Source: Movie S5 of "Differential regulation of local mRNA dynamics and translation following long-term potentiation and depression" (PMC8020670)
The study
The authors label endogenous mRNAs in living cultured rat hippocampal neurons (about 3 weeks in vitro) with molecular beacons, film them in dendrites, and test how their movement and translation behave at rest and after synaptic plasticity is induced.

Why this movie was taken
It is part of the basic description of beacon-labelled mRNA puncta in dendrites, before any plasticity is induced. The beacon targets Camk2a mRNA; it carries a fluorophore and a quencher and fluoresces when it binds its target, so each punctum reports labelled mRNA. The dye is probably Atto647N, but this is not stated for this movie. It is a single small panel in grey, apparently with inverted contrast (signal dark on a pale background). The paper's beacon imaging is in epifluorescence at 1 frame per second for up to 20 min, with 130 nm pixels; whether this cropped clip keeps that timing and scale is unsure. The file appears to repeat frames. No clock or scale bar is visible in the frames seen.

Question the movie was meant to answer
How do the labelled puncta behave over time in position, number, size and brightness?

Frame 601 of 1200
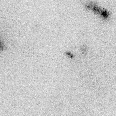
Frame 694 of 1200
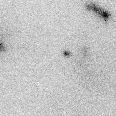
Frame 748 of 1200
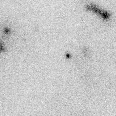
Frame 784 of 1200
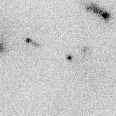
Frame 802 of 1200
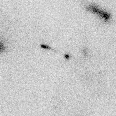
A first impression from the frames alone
Two Camk2a particles stay joined, and the pair takes over a hundred frames to become one round spot; two peaks briefly reappear much later. In the frames, two spots abut at 601. The pair is still elongated at 616 and 650, teardrop-shaped at 685-694 and round at 719. The notes record unchanged total signal, a two-peaked spot near 1151, and elongated shapes from 1095 onward. In other work, liquid-like RNA-protein condensates relax to a sphere after contact. This slow and perhaps incomplete rounding suggests (inference) a gel-like union or two bodies stuck together, not rapid mixing. The same pair met at 551 and 561-563 without staying together, so the lasting union is selective or depends on chance. Repeated frames make the real duration uncertain.

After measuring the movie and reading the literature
A published mRNA fusion looks double again seconds later
In one filmed case that the paper calls a fusion, two Camk2a mRNA particles in a dendrite join and then travel together for about ten minutes, but a few seconds after the last published still they are again visibly two spots, and near the end the joined spot is stretched once more, so lasting attachment fits better than quick blending.

This is one event in one movie, in one colour. Two-colour labelling, a vesicle marker and half-bleaching, which would prove attachment without mixing, are not available.

A slow Camk2a mRNA punctum is approached by a shuttling one at least four times between about frames 551 and 575, and each time they part. They then stay together from 587. The authors show this as a fusion, with stills ending four seconds later, near frame 591. By matching stills to frames, one file frame is about one second; the frames read are not repeats.

What follows that last still is the firm part. At 595-607 the object shows two peaks 0.43-0.59 um apart and near-equal in brightness. From 595 to 670, two spots fit better than one round spot in 38 of 38 frames, and an independent peak finder sees two maxima in most of them. The compact spot of 587-593 was itself better fitted as two in 2 of 4 frames, so it may never have been one body. The peaks draw closer and the object is round at this resolution from about 711. Its parts could still lie up to 0.26 um apart.

The late part is weaker. From 1030-1050, before a third particle passes, the spot elongates again, reaching axial ratios of 1.4-1.6. Two spots beat one round spot in 30 of 32 frames of 1137-1200, but beat an ellipse in only 12 of 32, and the peak finder lists no two-peak run there. Two parts are plausible, not proven. The two-versus-ellipse test is also poor in general: it favours two in 21 of 38 early frames and in about 65 of 143 round-phase frames.

The joined object moves as one twice, once over about 6 um. Its signal never falls to one particle's, but is about a third above the pre-join sum, unexplained. Another bright particle is also often elongated. In the beta-actin movie three contacts chosen by eye all ended in parting; no lasting join with reopening was found, and no second Camk2a event was tested.

I therefore read this pair as two bodies attached or sharing a carrier (about 60%), with gel-like union still possible (about 20%). The bodies may be beacon-filled vesicles, which the Methods warn of. Docking of RNA granules is known, for example on lysosomes. What remains new, within the passages and the SI figure I read, is that this published example of fusion looks double again seconds after its last still.

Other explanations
1. Gel-like or slow coalescence (first reader's idea): about 20%. For: separation shrinks over about 115 frames; a soft elongated body would also give the late ellipse. Against: compact at 587-593 before the two peaks of 595-607; elongation returns later. Not excluded.
2. Beacon-filled endosomes or lysosomes docking: about 30% for what the bodies are, overlapping the main reading. For: Methods report accumulation in vesicular structures after long incubation. Against: the authors report no specific signal with the GFP beacon (sm04 not checked by me).
3. Two unlinked particles in one pocket: about 10%. Against: joint moves at 851-870 and 1127-1135.
4. Rotation, defocus or blur. End-on rotation of a rigid pair may explain the round phase; defocus explains 900-1000. Blur in a 200 ms exposure cannot explain a near-stationary double spot for over 70 s.
5. Identity swap with the third particle at 1061-1069: about 5%. It was brighter (about 6000 versus 3700), and the spot had already elongated.

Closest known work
Nearest opened: PMC8020670 (source; passages and Fig S1): the same event, named fusion. Left as new: after the last still the object separates into two peaks, rounds about two minutes later, and elongates again.
PMC6890474 (opened in passages): RNA granules tethered to and moving with lysosomes through annexin A11. Same idea of lasting attachment without engulfment; differs in partner (lysosome) and in two-colour proof. Its ANXA11 droplets do fuse.
PMC6639396 (opened in passages): Rgs4 mRNA granules docking at synapses; no granule-granule joining in the passages found.
PMC10946522 (opened in passages): beta-actin and Arc mRNP transport; no joining in the passages found.
Abstract or opening only, not opened: PMC10978804 (P-body and stress granule docking), PMC8514506 (condensate fusion dynamics), PMC13335923 (STAU2 liquid-to-gel transition).
PMC4111226 (sought by id) is not in the open collection, so earlier reports of merging and splitting cannot be excluded.

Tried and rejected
Rejected: repeated frames, for the frames read; one particle slipping away at 587-600, as signal stays near 3750; the third particle's pass as the trigger of late elongation, which begins at 1030-1050.
Not settled: two spots versus one elongated body late in the movie; step versus smooth rounding; why the joined signal exceeds the sum.
Failed: a check crashed partway and a check returned nothing, neither is used; the automated pair finder failed in sm06.
Corrected from my first draft: 38 of 38 frames, not 45 of 45; the late 'two resolved peaks' is narrowed to re-elongation.

